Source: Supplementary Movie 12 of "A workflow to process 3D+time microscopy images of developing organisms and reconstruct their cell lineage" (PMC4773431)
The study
The authors build software that detects nuclei in 3D time-lapse images of live embryos (zebrafish, ascidian, sea urchin), tracks cells through divisions, and displays the lineage in a viewer, Mov-IT.

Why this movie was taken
It applies a published 110-cell-stage fate map to a whole Phallusia mammillata (ascidian) embryo, specimen Pm1, untreated apart from labelling. This is a computer reconstruction, not raw fluorescence. Nuclei were labelled with H2B-eGFP and imaged whole by two-photon microscopy every 180 s; the tracking was then manually checked. Each dot is a detected nucleus; thin lines are its path over the next time steps. Dot colour is the presumptive fate assigned at the start, at gastrula stage, and passed automatically to descendants; the key to the colours is not given. Single panel; the clock is in hours post fertilization (5.05 to 8.30); no scale bar. The caption says animal view, but the matching figure says vegetal view, so this is unsure; the circum notochord side is up at the start.

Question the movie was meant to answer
Where are the descendants of each colour-labelled group of cells over time?

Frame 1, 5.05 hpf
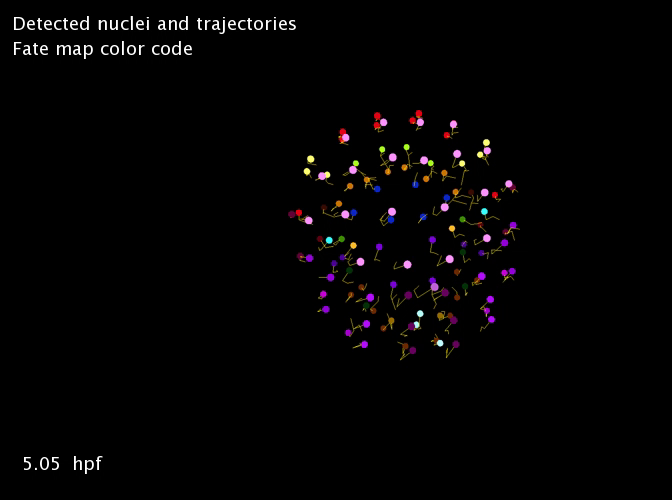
The system is a whole *Phallusia* embryo at the onset of gastrulation, with roughly a hundred cells, each represented by its H2B-eGFP-labelled nucleus. Ascidian embryos cleave in a nearly invariant pattern. Inherited maternal determinants and signals between neighbouring cells, such as FGF, have by this stage restricted most blastomeres to a single tissue: epidermis, nervous system, notochord, muscle, mesenchyme, endoderm or germ line. A fate map can therefore be laid onto individual cells. The reconstruction asks where each founder's descendants go as gastrulation and axis formation rearrange them; because labels are simply inherited, it does not measure differentiation itself.

At 5.05 hpf the founders still form a rounded embryo, and most fate groups occupy matching places left and right of the midline, as expected from bilateral cleavage. Several groups form arcs across the circum-notochord side, the prospective anterior, while others lie in lateral pairs or toward the opposite pole. One widely scattered set is probably epidermis, although without a key this is a guess. Inner and outer layers are superimposed, so neighbouring dots need not be touching cells. Many forward paths bend and some fork, suggesting that cells are about to move and that some will soon divide.

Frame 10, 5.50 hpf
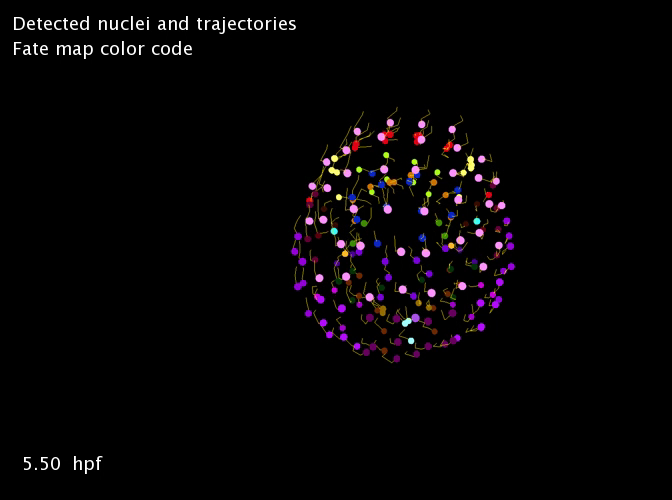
The embryo passes through a round of cleavage while gastrulating: nuclei multiply from roughly a hundred to about 160 without the embryo enlarging, so cytoplasm is being divided rather than added. Timing is specific to lineage. Four founders in one anterior arc become eight by about 5.20-5.25 hpf, and the six central cells, probably anterior endoderm from their number and position, roughly double by 5.25. Probable posterior epidermis doubles next, from about 16 to 32 by 5.30, and probable anterior epidermis follows about one time step later, from 20 to 40 by 5.35. The adjacent arc of eight, probably primary notochord, shows no clear increase, and some lateral pairs remain undivided. Lineage-specific cell-cycle control probably staggers these divisions.

The long parallel paths around 5.2–5.3 hpf mostly reflect the whole embryo turning, since its anterior and posterior ends shift in opposite directions. By 5.50, probable epidermal nuclei lie beyond the anteriormost fate group, which may be early epiboly, although embryo tilt could produce the same arrangement.

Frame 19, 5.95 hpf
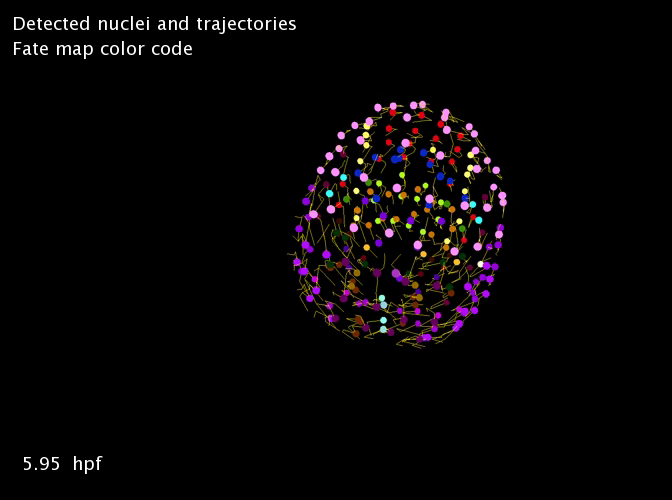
The embryo continues gastrulating while more lineages divide, and its midline tissues can now be told apart by depth. The probable anterior neural plate doubles, its four anterior columns going from about eight nuclei to sixteen between roughly 5.50 and 5.65 hpf. The probable primary notochord, which had lagged, goes from eight nuclei to sixteen, mostly by 5.80, and the lateral pair that probably founds secondary notochord becomes four by 5.60. A lateral founder on each side, perhaps a trunk lateral cell, divides between 5.80 and 5.90, one side a time step or two before the other: bilateral timing is close but not exact.

Notochord and the neighbouring probable posterior neural cells shift backward, while probable endoderm shifts forward with the overlying epidermis. An embryo pitching seen from the animal side would do this if endoderm already lies inside, beneath notochord and neural plate, as expected from invagination. The anterior neural group opens from tight clusters into a sheet, because it has doubled and because the pitch exposes it; the pitch also strengthens tilt over epiboly as the earlier explanation for epidermis beyond it. Sweeping parallel paths at 5.75–5.85 are again whole-embryo turning. The outline has barely elongated, so axis extension is not yet evident. Probable posterior epidermal nuclei begin to appear as close pairs at 5.95, the start of their next round.

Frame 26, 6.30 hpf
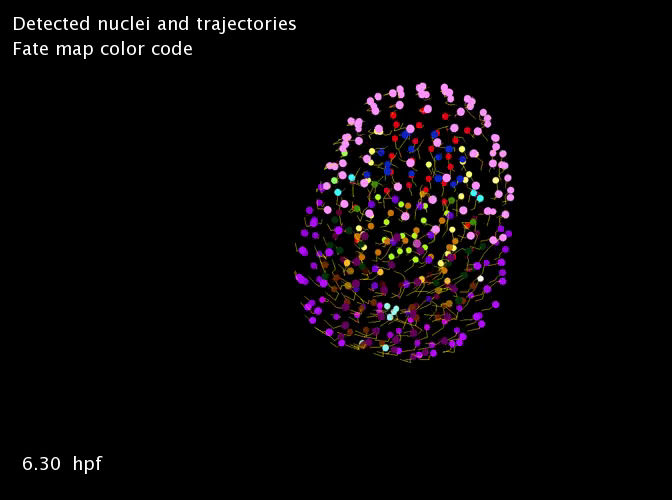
The epidermis goes through another round of division, posterior first and anterior a few minutes later, now clearly out of step with the tissues inside. Probable posterior epidermal nuclei multiply mainly between 5.95 and 6.10 hpf; a more central posterior set, for example, goes from about 12 to 21. Anterior epidermal nuclei then rise from about 40 to roughly 70, mainly between 6.05 and 6.20, and many remain as close pairs. The probable anterior neural plate, endoderm and trunk lateral cells show no comparable increase. At the posterior midline, one pair of a four-cell group, perhaps germ line or endodermal strand, becomes four by 6.15, while its sister pair stays undivided.

Probable anterior neural nuclei now form loose rows and columns behind the leading epidermis. They shift backward as the probable endoderm moves forward beneath or above them in projection, as expected for layers at different depths in a pitching embryo. An ordered grid is typical of ascidian neural plates.

The embryo outline lengthens by 10–15% without narrowing. Because this happens mostly at 6.05–6.20, alongside sweeping whole-embryo paths, and then stops, tilt probably explains much of it; convergent extension is not yet established.

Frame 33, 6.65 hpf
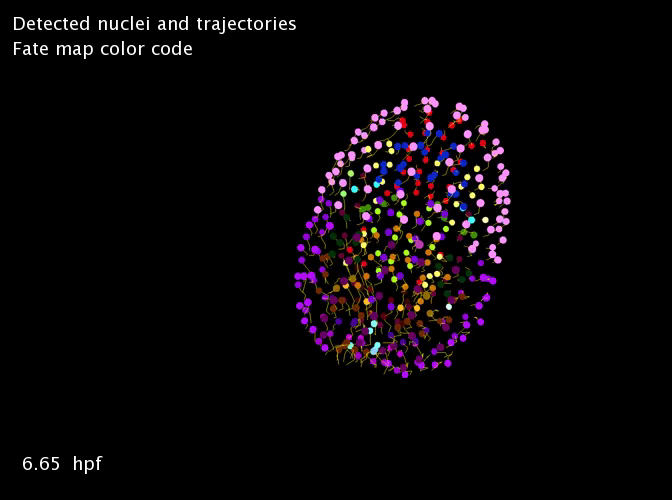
The probable anterior endoderm takes its turn to divide, while neighbouring lineages mostly pause. This central anterior group rises from about 14 nuclei to roughly 25-28, mainly after 6.45 hpf, and many remain as close doublets at 6.65. The probable anterior neural plate, overlapping it in projection, stays near twenty nuclei and keeps its columns. The probable notochord shows no clear increase, and the epidermis no new round. Endoderm thus divides well after the epidermal burst, extending the evidence for lineage-specific cycle timing.

At the posterior midline, the compact quartet, perhaps germ line or endodermal strand, spreads into two pairs along the head-tail axis. This could be early alignment with the axis, but the embryo is also turning: flank nuclei sweep together around 6.35-6.45, and by 6.65 anterior epidermis reaches farther back on one side. Long posterior-side paths are also concentrated on one flank, so they suggest rotation more than tail growth. Length is nearly unchanged, so axis elongation is still not evident.

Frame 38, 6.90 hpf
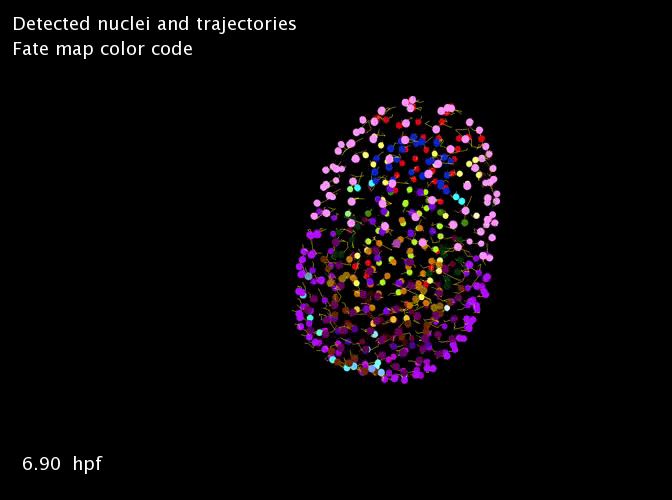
The posterior epidermis starts its next division round, about 50 minutes after its last and while the anterior epidermis still rests. Probable posterior epidermal nuclei around the rear margin rise from about 35 to at least 45, mainly after 6.75 hpf, with many in close pairs, and a second posterior set nearer the centre goes from about 21 to 34. Anterior epidermal and probable endodermal numbers hold roughly steady, so cycle timing differs by region even within one tissue.

The probable primary notochord divides as well. About 16 nuclei until 6.60 become roughly two dozen by 6.90, in companion tracking of its eight founders in this embryo, and here the same group grows denser and more closely spaced. Ascidian notochord makes 40 cells in all, which then stop dividing (PMC2966392), so this is probably the last round of the primary lineage. The group spreads somewhat along the head-tail axis without narrowing; the added nuclei alone could explain that, and embryo length barely changes.

Posterior sweeping paths shorten after 6.70 and the paired trunk lateral cells level up left to right, consistent with whole-embryo turning subsiding. Nuclei bearing the probable germ-line or endodermal-strand label appear abruptly up one flank at 6.85, among dividing epidermal nuclei; tracking error is likelier than migration.

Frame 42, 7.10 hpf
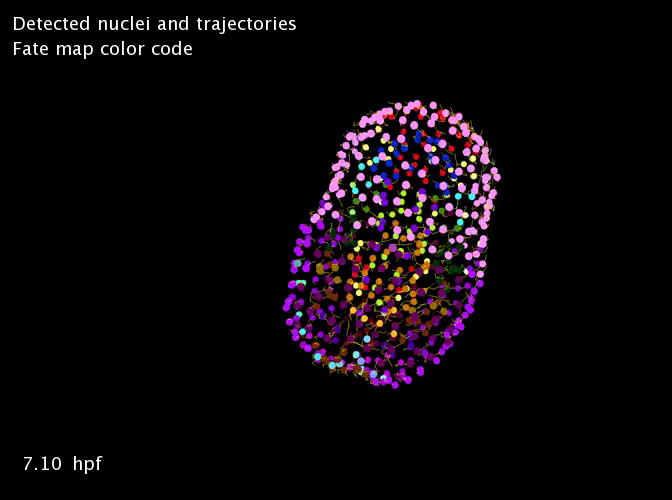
The anterior epidermis starts another division round, about an hour after its last and about a quarter of an hour behind the posterior epidermis. Its nuclei rise from roughly 65 to more than 90, mostly between 7.00 and 7.10 hpf, with new close pairs along the front margin. The posterior epidermis, which divided just before, shows no comparable burst, so the two regions remain out of step. The probable primary notochord completes its doubling to about 32 nuclei by 7.05–7.10. The probable trunk lateral cells also seem to divide, from two to four on one side and from two to at least three on the other between 6.95 and 7.05, again with imperfect bilateral synchrony.

The anterior half narrows slightly, by less than a tenth, and one flank becomes indented where anterior and posterior epidermis meet. This may be early shaping of trunk and tail, but long parallel posterior paths at 6.95–7.05 show that whole-embryo turning has resumed rather than subsided, and a roll could expose such an asymmetric waist. Overall length is nearly unchanged, so tail extension is still not established.

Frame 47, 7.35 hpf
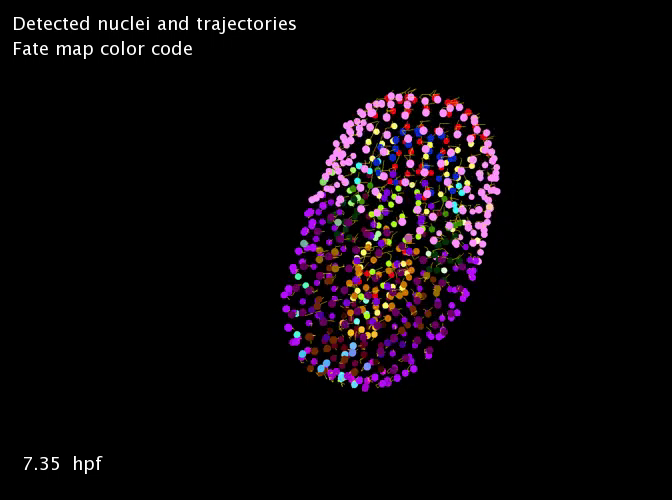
The anterior epidermis finishes its division round: its nuclei fill in along both flanks until about 7.20 hpf, then level off at perhaps 100 or slightly more. A paired set of nuclei flanking the probable anterior endoderm, perhaps from the neural plate border, follows, rising from roughly a dozen to about 17, mainly at 7.25–7.30 on both sides. Cycle timing therefore still differs between neighbouring lineages.

Posterior midline nuclei, which probably include notochord, gather into a narrower longitudinal band with loose columns along its edges. In ascidians, notochord cells intercalate toward the midline and so lengthen the axis; the embryo does lengthen by about 5% here, gradually rather than in one jump. This is the best hint so far of convergent extension. However, posterior nuclei also sweep sideways together until about 7.30, so rolling could contribute.

The flank indentation seen at 7.10 has largely smoothed out, so it was probably a matter of orientation rather than lasting separation of trunk and tail.

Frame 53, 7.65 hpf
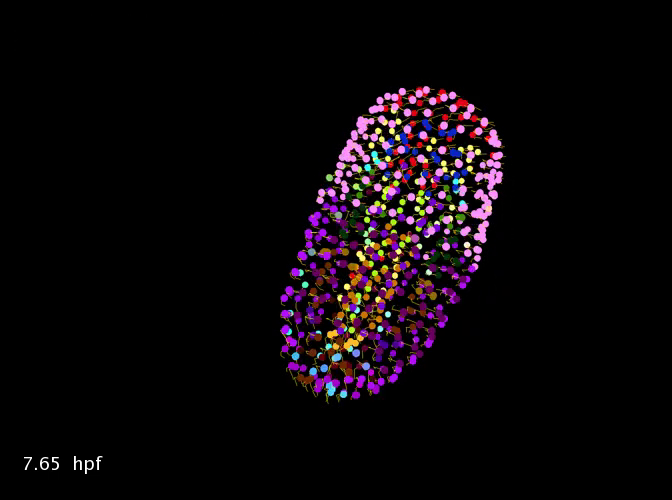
The embryo's axis now seems to be extending, with the midline tissues leading. The probable notochord nuclei draw into a longer, narrower band, perhaps a fifth longer by 7.65 hpf, while the whole embryo lengthens by only about 5% and its rear half slims slightly. No fate group shows a clear round of division, so rearrangement rather than proliferation explains the change better. Mediolateral intercalation, known from other ascidian work, is the likely mechanism, although single neighbour exchanges cannot be resolved here.

A small, distinct group stays at the band's posterior tip, as expected of secondary notochord. Probable posterior neural nuclei stretch backward over the same midline, consistent with a nerve cord lengthening together with notochord.

Whole-embryo turning still contributes: paths sweep together from 7.50, and in the last step the anterior and posterior ends swing in opposite directions. The band was already narrowing by 7.45, however, which strengthens the case for convergent extension.

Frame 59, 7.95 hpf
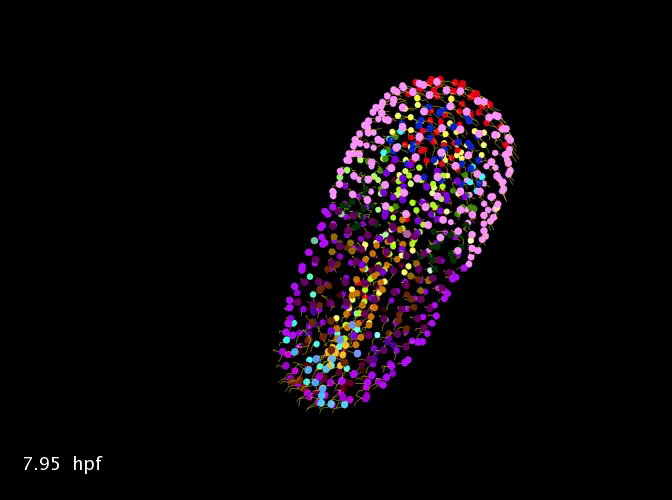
The embryo is now reshaping into a broad trunk and a slimmer tail rudiment, with the notochord lengthening faster than the whole. The probable primary and secondary notochord band grows roughly a fifth to a quarter longer and thins toward a narrow column. Its posterior-tip group, a crosswise cluster at 7.65 hpf, becomes stretched along the axis. The embryo lengthens by about 8%, fairly steadily, while its rear half narrows by about a tenth. Lengthening with narrowing, and no clear division burst in the notochord or epidermis, further supports convergent extension. Probably, intercalating notochord cells push the axis out while flanking muscle and epidermis are drawn along, although forces are not measured here.

Probable anterior neural nuclei, which had lined the front margin among the leading epidermis since about 7.10, become more crowded there from about 7.80. Neural plate folding could contribute, but parallel sweeping paths in the trunk point mainly to renewed pitching, which may also account for part of the apparent lengthening.

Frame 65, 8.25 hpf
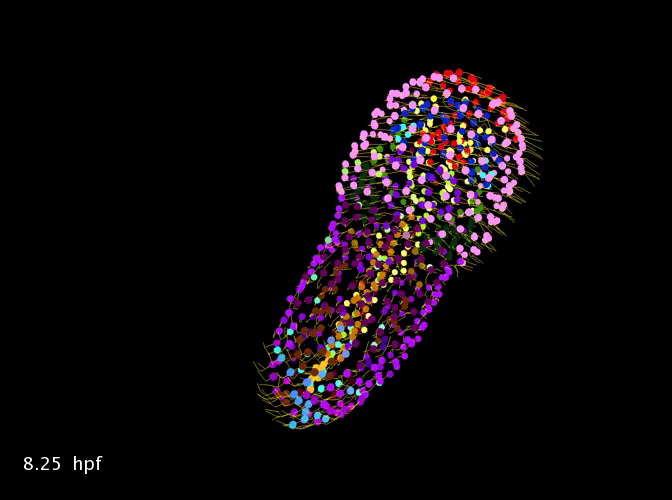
The embryo now divides visibly into a rounded trunk and a slimmer tail, as convergent extension continues along the midline. The probable notochord band lengthens by roughly a quarter and its posterior part approaches a narrow file, while the secondary-notochord group at its tip draws out into a thin streak. The whole embryo lengthens by about a tenth, gradually and mostly after 8.05 hpf. The tail narrows and the trunk does not, leaving a waist on both flanks, unlike the one-sided indentation of 7.10. The notochord shows no division burst, so rearrangement again explains its growth in length better than proliferation.

The posterior epidermis, now covering the tail, enters a further division round. Small condensed nuclei appear near the tail tip from about 8.05 in the fluorescence recording of this embryo and spread toward the tail base by 8.25, and here tail epidermal nuclei increase by about a fifth. The trunk epidermis shows no such change, so the posterior again divides first.

Probable anterior neural nuclei separate into a set at the front margin and a denser central cluster, most compact by 8.20–8.25. In ascidians this plate contributes to the palps and the sensory vesicle, so the split may reflect those fates and neural tube folding, but tilt could also overlap the nuclei. The last paths swing trunk and tail in opposite directions, indicating whole-embryo turning.

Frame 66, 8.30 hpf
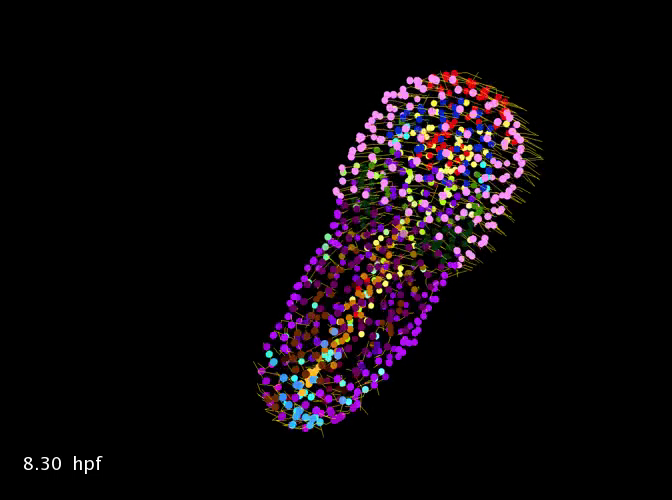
The tailbud-like organisation holds over this three-minute step: a rounded trunk, a slimmer tail, and the probable notochord as a narrow central band with the secondary-notochord streak toward its tip. Embryo length and the two-sided waist barely change. Trunk and tail shift slightly toward the same flank, so the opposing swing inferred at 8.25 hpf does not visibly continue; this is better read as whole-embryo movement than as growth. Condensed nuclei in the fluorescence recording show the tail epidermis still dividing, now up to the tail base.

At the tail tip, a posterior midline group looks denser, with overlapping nuclei. Its cells may be dividing or converging, but one step cannot separate this from a slight roll. A few nuclei with the probable anterior neural label lie within the notochord band, far from the main group. They are not a sudden appearance: a lateral founder on each flank carried this label at 5.05, and similar nuclei have lain behind the neural plate since, progressively nearer the midline until about 7.65. They are probably lateral neural cells that converged as the neural tube formed.

By the end, probable anterior neural and endodermal descendants occupy the trunk, while notochord descendants form the tail's axis. Rearrangement has thus separated the founder groups along the body, although their differentiation was not measured.

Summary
Ascidian embryos build a larva from few cells whose fates are restricted early, so morphogenesis depends on timed divisions and rearrangement of nearly fixed lineages. From 5.05 hpf, about 100 nuclei multiply to several hundred. Divisions are staggered: anterior epidermis around 5.3, 6.1 and 7.1 hpf; posterior epidermis slightly earlier each time, around 5.25, 6.0 and 6.8, and again in the tail from about 8.05; probable anterior neural plate around 5.6; probable notochord by 5.8, then from about 16 to 32 nuclei between 6.65 and 7.05; probable endoderm mainly after 6.45. Tissue names are inferred from position.

During gastrulation, probable endoderm and neural plate slide past each other in projection, as expected of inner and outer layers. From about 7.35 hpf, after its last division, the probable notochord narrows and lengthens, and a slim tail separates from a rounded trunk by 8.25. Projected embryo length at 8.30 is about 60% greater than at 5.05, although whole-embryo turning contributes. Convergent extension, known in ascidian notochord, is the likely driver; forces and individual neighbour exchanges were not seen.

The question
Partly answered. By 8.30 hpf, anterior epidermal descendants cover the trunk and posterior epidermal descendants the tail. Probable anterior neural and endodermal descendants lie mainly in the trunk. Probable primary notochord runs along the tail axis, and the secondary notochord founders, a left-right pair at 5.05, have converged into a midline streak near the tip. Trunk lateral descendants remain paired in the trunk. Comparing 5.05, 7.65 and 8.30 shows this best.

Tissue identities remain uncertain without the key, superimposed depths hide layering, and inherited labels do not test differentiation. The posterior germ-line or endodermal-strand label is least reliable, because similar labels appear abruptly along one flank at 6.85.

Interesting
1. Posterior epidermis divides before anterior epidermis in every round, and its lead grows from about 3 minutes to roughly 6 and then 15. The posterior cycle is therefore slightly shorter; regional cell-cycle regulators could set this. I am fairly sure of the order, not its cause. Count divisions in 3D across several embryos, then perturb candidate regulators such as Cdc25 regionally.

2. The notochord lengthens proportionally more than the whole embryo from 7.65 to 8.25 hpf, after reaching about 32 primary-lineage nuclei, so division does not explain it. It may drive tail extension. Confidence is moderate, since tilt alters projected length. Correct the tracks for rotation, measure neighbour exchange with membrane labels, and block notochord intercalation.

3. A few nuclei along the tail midline share the anterior neural label. A lateral founder on each side carries it at 5.05, and similar nuclei lie progressively nearer the midline until about 7.65. They may be lateral neural cells converging during neural tube formation. Confidence is moderate, because overlap interrupts the tracks; backtrack them in 3D and photoconvert the founders.

